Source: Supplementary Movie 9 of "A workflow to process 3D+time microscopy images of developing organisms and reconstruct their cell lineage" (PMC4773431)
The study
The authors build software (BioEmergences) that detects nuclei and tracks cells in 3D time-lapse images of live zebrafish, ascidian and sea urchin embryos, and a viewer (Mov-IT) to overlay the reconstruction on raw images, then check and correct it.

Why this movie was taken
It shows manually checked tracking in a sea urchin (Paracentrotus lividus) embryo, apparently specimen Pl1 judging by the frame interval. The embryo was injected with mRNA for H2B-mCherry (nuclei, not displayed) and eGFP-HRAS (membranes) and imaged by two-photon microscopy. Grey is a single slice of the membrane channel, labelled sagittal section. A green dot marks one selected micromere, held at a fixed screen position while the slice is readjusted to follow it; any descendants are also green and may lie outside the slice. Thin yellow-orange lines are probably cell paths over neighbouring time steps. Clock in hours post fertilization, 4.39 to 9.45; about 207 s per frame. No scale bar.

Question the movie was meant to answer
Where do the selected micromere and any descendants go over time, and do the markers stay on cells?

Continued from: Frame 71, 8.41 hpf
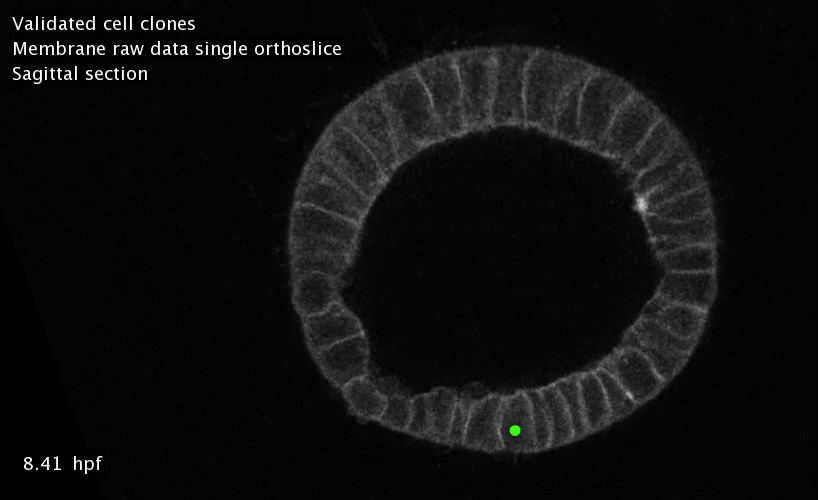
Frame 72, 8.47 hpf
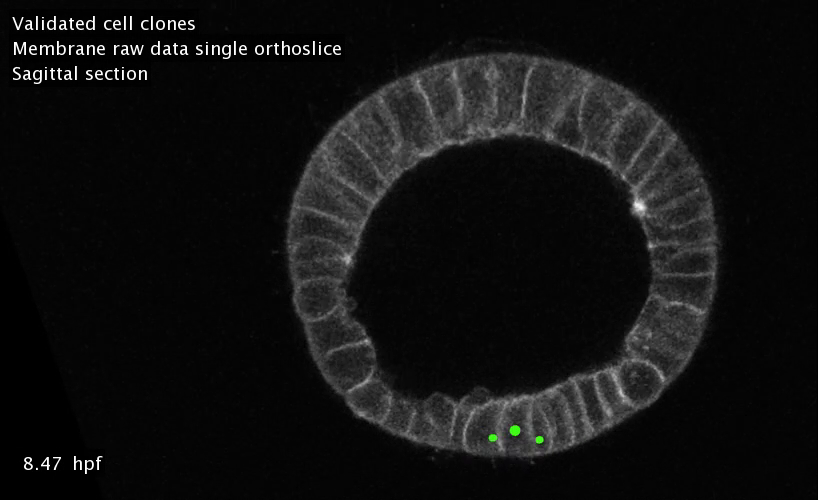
Mitosis continues near the vegetal wall. A box-shaped cell on one flank becomes nearly circular by 8.47, probably by rounding under rising cortical tension. Beside it, a large swollen profile with a ragged blastocoel edge replaces several narrower ones. That change is too abrupt to read as growth or cell fusion, so the readjusted slice has probably cut different cells.

On the opposite flank, the round subequatorial cell stays round without a dividing wall, and a cell closer to the vegetal pole becomes rounder. Small basal bulges project into the blastocoel, perhaps mitotic blebs, while animal cells remain tall and firmly joined. The general vegetal-first order holds, but timing is patchy locally.

Two relatives' markers return in slender columns flanking the tracked micromere. This fits re-entry into the slice; nothing shows the tracked cell dividing or any clone member ingressing.

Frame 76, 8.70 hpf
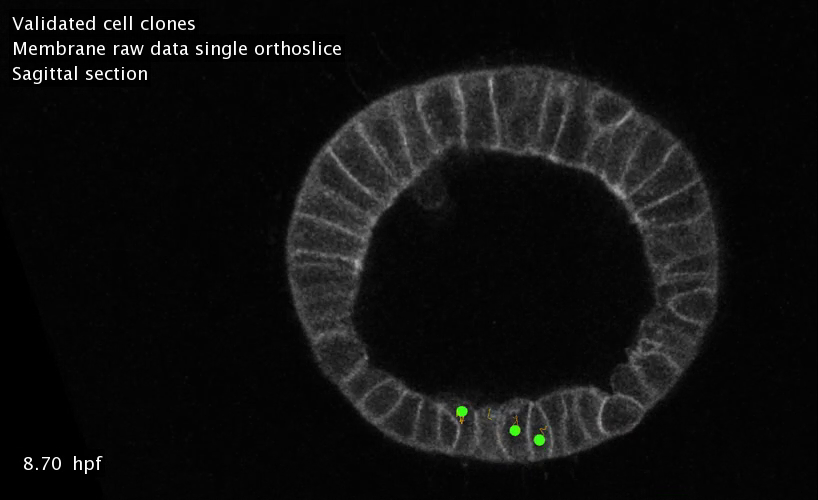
The mitotic round finishes along parts of the vegetal flanks and begins to reach the animal half. The round cell beside the vegetal wall stays circular through 8.59 hpf, and narrower, irregular profiles replace it by 8.64, so it has probably divided. At 8.70 another round cell lies there beneath small, ragged profiles, but the readjusted slice could have introduced it. An animal-shoulder cell forms a compact, rounded profile at the outer surface by 8.70, consistent with mitotic rounding at the apical side, while most animal cells stay tall.

Beneath the opposite shoulder, a faint dome grows into the blastocoel from 8.59, perhaps a basal bleb or an out-of-plane cell. Its animal-side position argues against an ingressing micromere.

All four clone markers share the slice at 8.53–8.59, with no confirmed division. One then sits close to the blastocoel surface; basal nuclear positioning could precede ingression, but this cell remains in the vegetal wall. Strands now visible near both poles further support ciliation.

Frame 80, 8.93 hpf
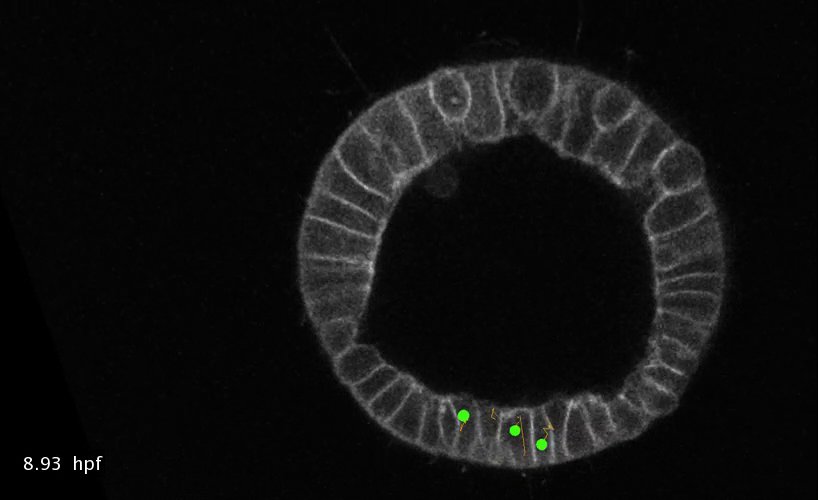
The mitotic round now reaches the animal half as the vegetal flanks settle. One vegetal-flank cell is spherical at 8.76-8.82 hpf, flattens into narrower, ragged profiles at 8.87, and smaller cells sit there by 8.93; the opposite flank's round cell also gives way to slender ones. Animal cells meanwhile round up against the outer surface: one shoulder cell by 8.76, then a pole cell and a cell on the opposite upper flank by 8.93. Their basal ends withdraw, notching the blastocoel lining, probably as cortical tension pulls each cell toward its apical attachments. None shows a dividing wall yet.

The faint dome beneath the shoulder is now a sphere of steady size. Lasting about 20 minutes, it is less likely to be a mitotic bleb than I suggested; an out-of-plane or extruded cell is possible.

The visible clone members stay undivided in the vegetal columns. A long apicobasal track beside the tracked cell hints at rapid nuclear movement or a tracking jump. Longer strands near the animal pole further support ciliation.

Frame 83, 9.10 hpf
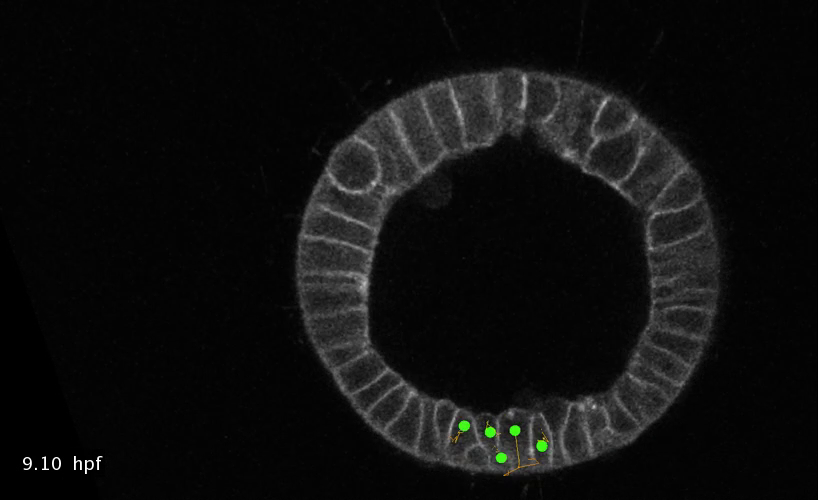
The mitotic round works through the animal half, and the micromere clone now shows its own renewed proliferation. The round cell at the animal pole broadens at 9.05 hpf, and by 9.10 a bright, straight wall stands perpendicular to the outer surface, dividing it so that both daughters stay in the epithelium. A cell on one upper flank rounds between 8.99 and 9.05 and remains spherical. The rounded cell on the opposite flank gives way to narrower profiles, consistent with division, although no furrow is resolved.

Five clone markers appear at 9.10, one more than before, so at least one relative has probably divided, even if cytokinesis was missed or off-slice. The new marker lies apically, beside a small rounded profile present since 8.99. The tracked cell remains single, but its path now runs to the apical surface and forks. If that path includes upcoming steps, it predicts apical nuclear movement followed by division, making the tracking jump I suggested less likely.

A faint dome above the vegetal wall might be an out-of-plane cell or bleb; ingression is not shown.

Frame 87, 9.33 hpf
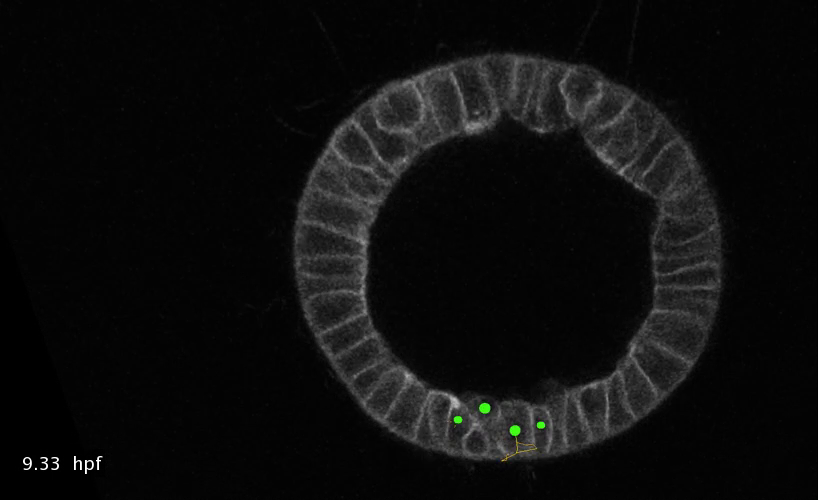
The mitotic round continues through the animal half, with each cell rounding, cleaving and flattening on its own schedule. The spherical upper-flank cell looks smaller at 9.16 hpf, then irregular profiles replace it, and narrower walled cells lie there by 9.33, so it has probably divided. Beside the animal pole, another cell swells from 9.22, is nearly circular at 9.28, and has a pinched, lobed outline at 9.33, perhaps a cleavage furrow. A shoulder cell on the opposite side is newly round.

In the micromere clone, one marker shifts basally while its probable sister stays apical at 9.22–9.28; a path linking them fits apical division followed by one nucleus returning inward. That basal cell remains in the vegetal wall, so ingression is not shown. The apical marker is absent at 9.33, most simply because the cell has left the slice. The tracked micromere is still single, so the division suggested by its forked path remains unconfirmed.

The faint sphere beneath the shoulder fades by 9.28, favouring an out-of-plane structure.

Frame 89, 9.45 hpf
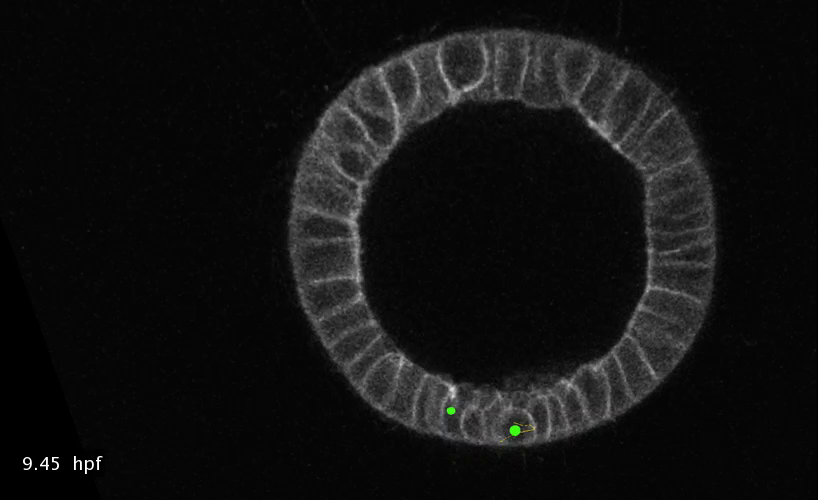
The tracked micromere now seems to be entering mitosis. Its nucleus moves toward the outer surface between 9.39 and 9.45 hpf, and a rounded membrane outlines the cell there. This matches the apical path shown earlier, so that path most likely includes upcoming steps and was not a tracking jump. In many epithelia, nuclei move apically before the cell rounds and divides. The fork predicts daughters, but there is still a single marker, so division remains unconfirmed. The other clone markers drop from three to one, too abruptly for cell loss; the shifted slice has probably missed them. None has visibly ingressed.

In the animal half, the rounded shoulder cell becomes smaller and irregular at 9.39, then narrower cells occupy its place at 9.45, suggesting division. Near the pole, a box-shaped cell rounds within about one frame. The lobed cell across the pole gives way to smoother profiles without a clear dividing wall, leaving its suspected furrow unproven. Meanwhile, the blastocoel lining smooths, probably as daughters re-extend basally.

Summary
The embryo builds a blastula by cycling between loosening and tightening. Blastomeres round up in mitosis and lose lateral contact, then cleave and press back together, probably as cortical tension falls and adhesion returns. At 4.39 hpf, the 32-cell stage, a few bulging blastomeres surround an open-sided cavity. Near-synchronous rounds around 4.6–4.8 and 5.1–5.4 hpf give way to staggered ones from about 5.8, 6.6 and 7.9 hpf, the last two spreading roughly from vegetal to animal. Between rounds the wall becomes smooth, notably at 6.5 and 7.5–7.7 hpf. By 9.45 hpf narrow, straight-walled cells enclose a sharply lined blastocoel, and the outer strands, first faint at 7.6, are probably cilia.

The selected cell is a large micromere, by its match to the study's fate map of this embryo. It has two descendants by 5.02 hpf, and both divide again from about 5.88, probably within minutes of each other, although the fourth cell enters view only at 6.11. The clone then shows no further division until a fifth marker appears at 9.10. All visible members stay in the vegetal wall; no ingression is seen.

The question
The movie answers it partly. The micromere's visible descendants stay close together in the vegetal epithelium from 4.39 to 9.45 hpf. Markers increase at 5.02, 5.88, 6.11 and 9.10 hpf, but a single slice can miss births: the increase at 6.11 is probably a cell entering the slice. The tracked cell's final division is predicted but not shown. Placement is hard to judge at 4.39, when membranes are faint, and is less secure at 7.03 and 7.95, when a marker lies at the embryo's outer edge. It is well supported at 5.65, 5.94, 8.47 and 9.45, when markers sit inside outlined cells. Markers vanish at 6.86 and 7.32 and later return, fitting slice exit. Because nuclei are not displayed, these frames show plausible cell placement but cannot independently prove identity.

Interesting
1. The tracked cell stays single from 5.94 to 9.45 hpf while neighbours pass through at least two mitotic rounds. This could reflect an early, lineage-specific lengthening of the cell cycle before skeletogenic behaviour. I am fairly confident of the pause, less of its cause. Full 3D lineages with H2B and an S-phase reporter, with and without micromere specification, would test it.

2. Mitotic rounds become vegetal-first and slower, from about 35–40 minutes to about 70 in the vegetal flanks. In the animal half, the last two rounds of rounding, near 7.0–7.1 and 8.8–9.1 hpf, are almost two hours apart, so the cycle may lengthen more there. Regional cell-cycle timing could explain this. My confidence is moderate, because the slice shifts and timing is patchy. Mapping every division against the animal-vegetal axis, then perturbing vegetal signalling, would test it.

3. Late in the movie the clone's markers travel along the apicobasal axis: one relative yields an apical marker at 9.10, and the tracked cell moves to the outer surface by 9.45 on a path that then forks. Apical nuclear movement before division could explain this. My confidence is moderate, since few cells show it. Tracking H2B against the outlined membranes in 3D, with and without actomyosin inhibition, would test it.

